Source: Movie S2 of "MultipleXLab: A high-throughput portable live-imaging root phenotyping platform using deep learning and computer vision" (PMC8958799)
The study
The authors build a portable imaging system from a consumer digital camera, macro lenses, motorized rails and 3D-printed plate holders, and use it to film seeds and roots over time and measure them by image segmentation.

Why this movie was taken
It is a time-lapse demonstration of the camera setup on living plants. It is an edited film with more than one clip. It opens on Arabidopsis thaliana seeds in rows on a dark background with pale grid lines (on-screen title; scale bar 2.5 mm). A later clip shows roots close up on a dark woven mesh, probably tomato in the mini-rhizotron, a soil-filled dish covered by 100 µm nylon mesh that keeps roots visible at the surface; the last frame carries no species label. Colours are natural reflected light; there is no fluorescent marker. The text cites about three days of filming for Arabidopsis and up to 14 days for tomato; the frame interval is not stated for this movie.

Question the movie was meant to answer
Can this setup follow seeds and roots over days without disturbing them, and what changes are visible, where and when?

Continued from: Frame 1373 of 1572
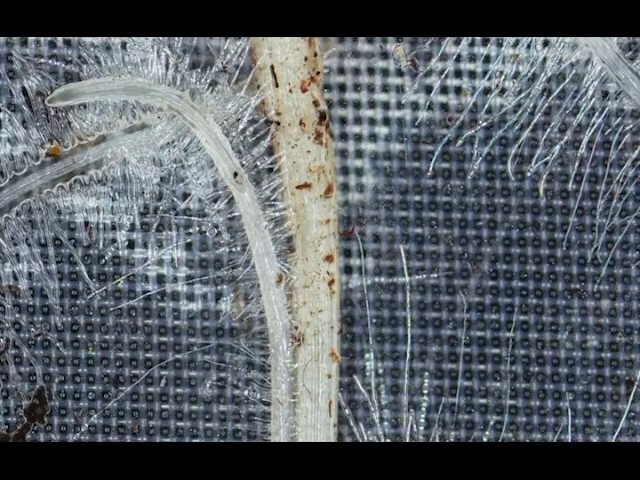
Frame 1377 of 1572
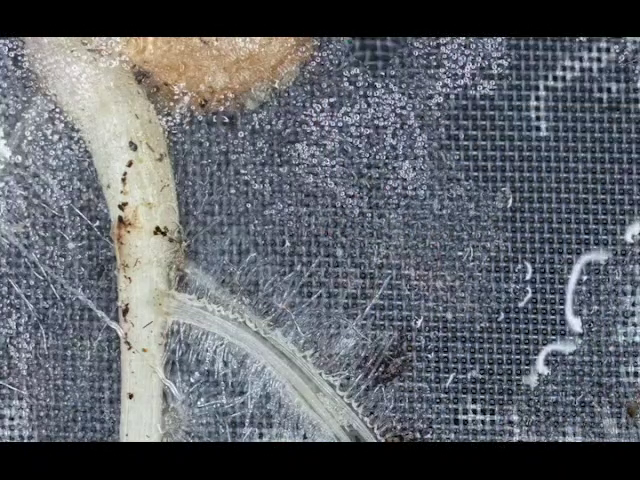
The film cuts to the left tomato plant of the wider view, where a lateral root branches close to the shoot beside a fuzzy seed coat. It is a replay from before the new lateral seen there had emerged. The bent axis thickens toward the coat, probably through the root-hypocotyl transition, and measured against the mesh it is stouter than the previous primary root, as expected of older tissue nearer the shoot. Before the cut, the young climbing lateral shows no detectable advance.

The lateral here already arches away and downward, with dense hairs on both flanks, so its base has matured. It probably arose from the pericycle and broke out through the outer tissues, though neither step is seen here. A faint hairy strip just above it could be a second lateral or wet hairs. The scalloped edge along the root is probably water held between hair bases. The pale curved bodies on open mesh are probably merged condensation: in the wider view, such shapes formed as fine droplets ran together.

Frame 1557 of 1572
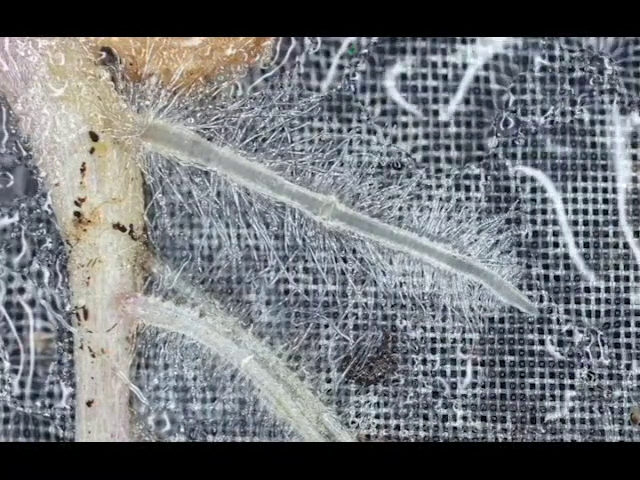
A new root breaks out of the thick axis near the seed coat and grows into a hairy absorbing branch. This is the left plant's late lateral from the wider view, replayed in detail, so it counts as one emergence. It first appears as a bare, blunt peg above the older lateral. Hairs then radiate from both flanks of its base and mature progressively behind the bare tip. Extension speeds up after emergence and slows slightly at the end, assuming even frame timing. A late-appearing kink stays put as the tip advances, so new length comes from the tip region. In open space it stays nearly straight and shallowly downward, in keeping with a non-vertical set-point. Its two-sided hairs suggest that earlier one-sided hairs reflected bending or confinement.

This close to the root-hypocotyl transition, it could be a lateral or an adventitious root, probably from pericycle or other vascular-associated cells. The axis thickens, probably through cambial growth, and pinks around the older lateral's base, suggesting anthocyanin.

The faint hairy strip I noted is not this root. The pale curved bodies return at regular intervals and thin out or vanish between, so they are merging condensation rather than roots or animals; the root grows on through each cycle.

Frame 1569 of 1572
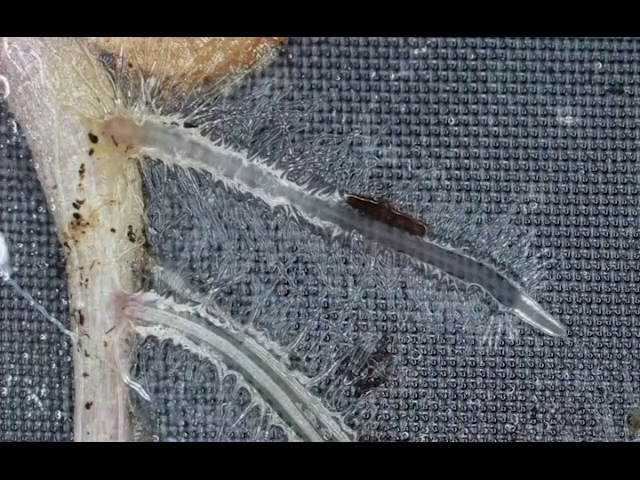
The new branch root keeps growing by its tip through a sudden change in wetness. The mesh clears, brown debris lands against the root, and a water film surrounds it, probably after rewatering or handling the cover; the end of the wider view showed this same moment. The tip's advance across this jump is only slightly more than later growth would predict, so any pause or time gap was probably brief, and elongation then continues steadily. The root looks stouter and more translucent inside the film, probably from refraction or contact with the cover rather than swelling.

The film then retreats from base toward tip. Capillary forces probably gather hair bases into pointed tufts, while the bare, bright tip projects ahead. A small fan of hairs appears late on the lower flank just behind the tip, where cells should be maturing, although unmasking may contribute.

The kink I described has vanished, so it was probably a surface or water feature. The pale curved bodies disappear together as the mesh is wetted, as condensation would.

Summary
Seeds become anchored, absorbing and branching plants as turgor-driven expansion, directional growth and cell maturation act together. Frame numbers give only the order within a clip, because the film is edited, replays several scenes and states no interval. Forty closed Arabidopsis seeds (frame 1) germinate unevenly: about 25 show radicles by frame 101 and 29 by frame 213, when the leaders have open, green cotyledons; most redder-brown seeds stay closed. Four tomato seeds germinate between frames 217 and 333, and their radicles bend, probably through gravity-directed auxin. Hairs then mature behind bare tips, and hypocotyls arch and green by frame 445; a replay (481–745) repeats this closely, with cotyledons still enclosed. Three older tomato plants, not shown to be the same individuals, extend laterals that deflect, buckle, double back or climb at primary roots, mostly early; later a new root emerges high on the left plant (749–921). The remaining clips (931–1569) replay these same events close up, ending with growth through sudden wetting. Lateral initiation, hormones and uptake remain hidden and are inferred from other work.

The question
The movie answers this partly. It clearly shows that the setup can follow individual seeds and roots: Arabidopsis germination and greening (1–213), tomato radicle emergence, bending, hairs and hypocotyl arching (217–745), lateral extension and contact, and new-root emergence (749–921, detailed in 931–1569). Changes can be placed at the seed's tapered end, the root tip, the hair zone behind it, the hypocotyl and the primary root's flanks. Days are not shown directly, since no clock or interval appears, and cuts and skipped time break continuity; condensation returns at regular spacing, but its period is unknown. Nor is lack of disturbance proven: continued growth argues against gross harm, but condensation, apparent rewatering or handling, and confinement under a probable cover occur without unfilmed controls.

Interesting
1. Two tomato radicles start hairs on opposite flanks, each convex (577–745). Bending may advance hair formation through uneven auxin or mechanical strain. Confidence is low to moderate: only two roots, and hidden hairs are possible. Test by rotating plates or bending roots under uniform moisture, with auxin reporters and auxin-response mutants.

2. Laterals repeatedly turn at primary roots, and one climbs shootward, then nearly stops while a new lateral elsewhere keeps growing (749–921, with close-ups to 1373). Contact and confinement may override their weak gravity response and finally halt them. Confidence is high that paths change at several junctions on all three plants, moderate about cause; the close-ups add detail, not independent cases. Test with inert rods, varied cover gaps, rotated plates and killed roots, which would separate touch from chemical signals.

3. Coat colour at frame 1 foretells Arabidopsis germination: of 12 redder-brown seeds, 10 are still closed at frame 213 and two germinated late, against 22 of 23 yellower seeds germinated (five seeds under the title were not judged). The closed seeds all lie on the left, but so do ten of the 12 redder ones, so coat state is a likelier link than position. Tannin-linked dormancy, seed lot, viability or early coat splitting could explain it. Confidence is high in the pattern, low in its cause. Test by sorting seeds by colour, randomising positions, and applying stratification, gibberellin and viability staining.

